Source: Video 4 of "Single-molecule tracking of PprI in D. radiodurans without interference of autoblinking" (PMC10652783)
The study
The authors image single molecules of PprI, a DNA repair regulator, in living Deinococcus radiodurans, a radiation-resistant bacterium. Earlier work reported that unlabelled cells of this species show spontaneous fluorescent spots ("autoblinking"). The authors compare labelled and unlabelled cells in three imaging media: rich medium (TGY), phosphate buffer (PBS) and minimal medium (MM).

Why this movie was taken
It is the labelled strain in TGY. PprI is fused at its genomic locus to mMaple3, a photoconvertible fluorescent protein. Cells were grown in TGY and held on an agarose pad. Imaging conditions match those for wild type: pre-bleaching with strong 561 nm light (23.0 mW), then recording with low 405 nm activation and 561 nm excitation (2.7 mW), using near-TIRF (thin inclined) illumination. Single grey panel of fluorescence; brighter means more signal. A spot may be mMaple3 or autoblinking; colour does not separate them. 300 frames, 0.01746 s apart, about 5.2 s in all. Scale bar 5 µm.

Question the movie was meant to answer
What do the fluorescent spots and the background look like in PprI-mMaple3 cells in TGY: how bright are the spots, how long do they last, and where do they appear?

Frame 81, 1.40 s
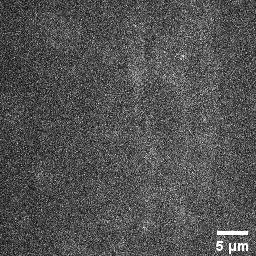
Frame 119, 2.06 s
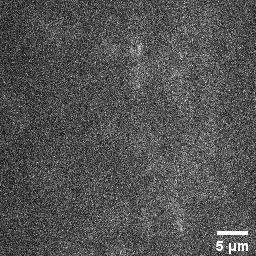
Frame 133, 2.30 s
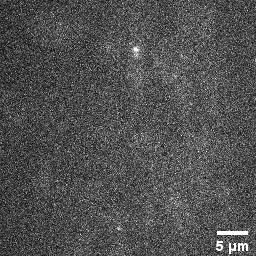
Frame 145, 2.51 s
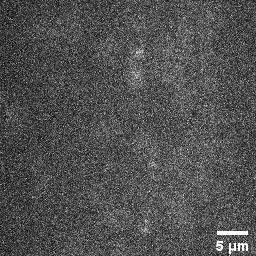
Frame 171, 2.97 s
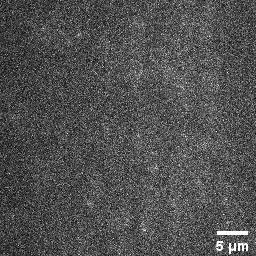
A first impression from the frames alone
One spot-sized site is re-lit over more than 3 s. Seen in frames: on the contact sheets a weak compact spot returns to within about half a micrometre of one place at about 1.40, 2.37, 2.51, 2.97, 3.13, 3.58, 4.17, 4.31, 4.47 and 4.77 s. The notes joined only part of this series (4.24–4.78 s). The returns are dim and separated by dark gaps, unlike the bright, varied flares on the septum of the stacked cells. Established knowledge: photoconverted mMaple-type proteins can blink, and earlier work traces autoblinking to fluorophores binding briefly to the wall. Inference: either one fixed, dim emitter that blinks (a stably held PprI-mMaple3, perhaps lying deep in the thin illumination) or a patch of wall that keeps catching fluorophores. A wall docking site at this scale would make autoblinking spatially non-random and would mimic an immobile protein fraction.

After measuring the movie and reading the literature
A "re-lit" spot is one faint, lasting light
A spot on one bacterium that seemed to switch on again and again is best read as a faint, nearly fixed light that stayed on for about two seconds and then went out abruptly; camera noise made it look as if it flashed.

The first reader saw a weak spot return about ten times to one place on a cell pair and suggested a blinking, fixed PprI-mMaple3 molecule or a patch of wall that keeps catching fluorophores. This is one site in one cell pair, and nothing in this movie can tell label from autoblinking; nor is it shown to be a single molecule.

The site is real. It is the brightest point of the time-averaged, band-passed movie and exceeds threshold in 84 frames, where the next separate site reaches 48. It is dark early, around frames 93-134, and after 280, so it is not static wall light.

What it does differs from the description. The signal rises from about frame 136, stays up until 280 and disappears within about one frame. In frames 159-280 only 5 of 122 frames look dark, never more than two together, as steady light plus noise predicts. Three gaps of three frames would almost always have shown; isolated gaps of one or two frames would not. The 1.40 s event belongs to an earlier, separate faint emitter 0.35 µm away.

Against a simple fixed point, y positions spread more than in all 180 simulated static spots, although x agrees and the field does not drift; brightness also falls to about 60% mid-way. Slow confined motion, two overlapping emitters, or nearby flashes remain possible.

A docking patch is not excluded. Close pairs of events exceed chance in 3 of 6 movies and not in the other 3, but the test counts a long emitter as repeats, so it does not decide.

Similar dim plateaus occur in 3 of 3 unlabelled movies. Of 7 such sites, 5 fit steady light, one is borderline and one has a true dark gap. Floc'h et al. described immobile autoblinking hotspots visible for over a second in this species; the source paper plots immobile clusters in both strains. I lean to an autoblinking hotspot, with held PprI-mMaple3 a live rival.

What remains is a caution on method. A 3-sd threshold with one lost frame allowed splits this plateau into 11-12 tracks; a simulated steady emitter of the same brightness gives 11-13, and bright ones stay whole. Duration, one of the paper's criteria (mean 1.41 frames for autoblinking in minimal medium), could therefore miss dim, lasting emitters. Only one of my unlabelled sites is in minimal medium, and the authors' pipeline was not run, so that is inference.

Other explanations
1) Wall patch that keeps catching fluorophores: about 0.12 for the main series. For: two emitters within 0.35 µm, level changes, y spread; and close event pairs (<0.52 µm, >25 frames apart) exceed cell-weighted chance in 3 of 6 movies: main 26 against 95% limit 17, Video 1 13 against 7, Video 2 5 against 4; not in 3 of 6. That test does not separate patches from long emitters: at this site four of the counted 'events' (173, 223, 245, 271) are the same plateau. Against: no repeated dark gaps and a one-frame end.
2) One fixed blinking mMaple3 for the whole 1.40-4.77 s: <0.05; early and late places differ, repeated gaps absent. A stably held, non-blinking PprI-mMaple3 for the late plateau remains about 0.35 as the identity.
3) Autoblinking hotspot: about 0.55 as the identity. For: similar plateaus in 3 of 3 unlabelled movies; published hotspots >1 s. Against: the usual autoblinking lifetime is far shorter, and 1-2 of 7 unlabelled sites were not clean steady plateaus.
4) Noise or static wall light: rejected, the site is dark in 1-20, 93-134 and 281-300.
5) Drift or repeated frames: rejected.

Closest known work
PMC6145920 (Floc'h 2018; opened, passages) is nearest: same species, unlabelled; a few immobile autoblinking molecules stay visible >1 s as 'hotspots' (their Fig S11, not seen); about half nearly immobile; typical apparent bleaching rate ~18 per s. Same: a lasting, nearly fixed spot. Left as new: a case near the detection limit in a labelled strain, and the measured splitting of it by a threshold. PMC10652783 (source; opened): immobile clusters plotted, no such case described. PMC7536177 (abstract only): photoswitchable-protein blinking over seconds, relevant to the rival. PMC4892463 (abstract only): detection and linking at low signal/noise.

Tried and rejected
Re-lighting with repeated dark gaps in 159-280 (rejected). One point for the whole 1.40-4.77 s (rejected). A perfectly static point for the late plateau (rejected in y). A first count of long-lived sites was dropped because smoothing lengthens events; a check counts are not used as rates, as some candidates ((248,79) and (104,92) in Video 6) are plainly not plateaus. The pair-clustering test is inconclusive because long emitters are counted as repeats. Unlabelled difference images are narrower than the spots here in some cases (s 0.90-1.28 px), so the match in kind is approximate. First drift call failed, redone in 14. Brightness is not compared across movies.

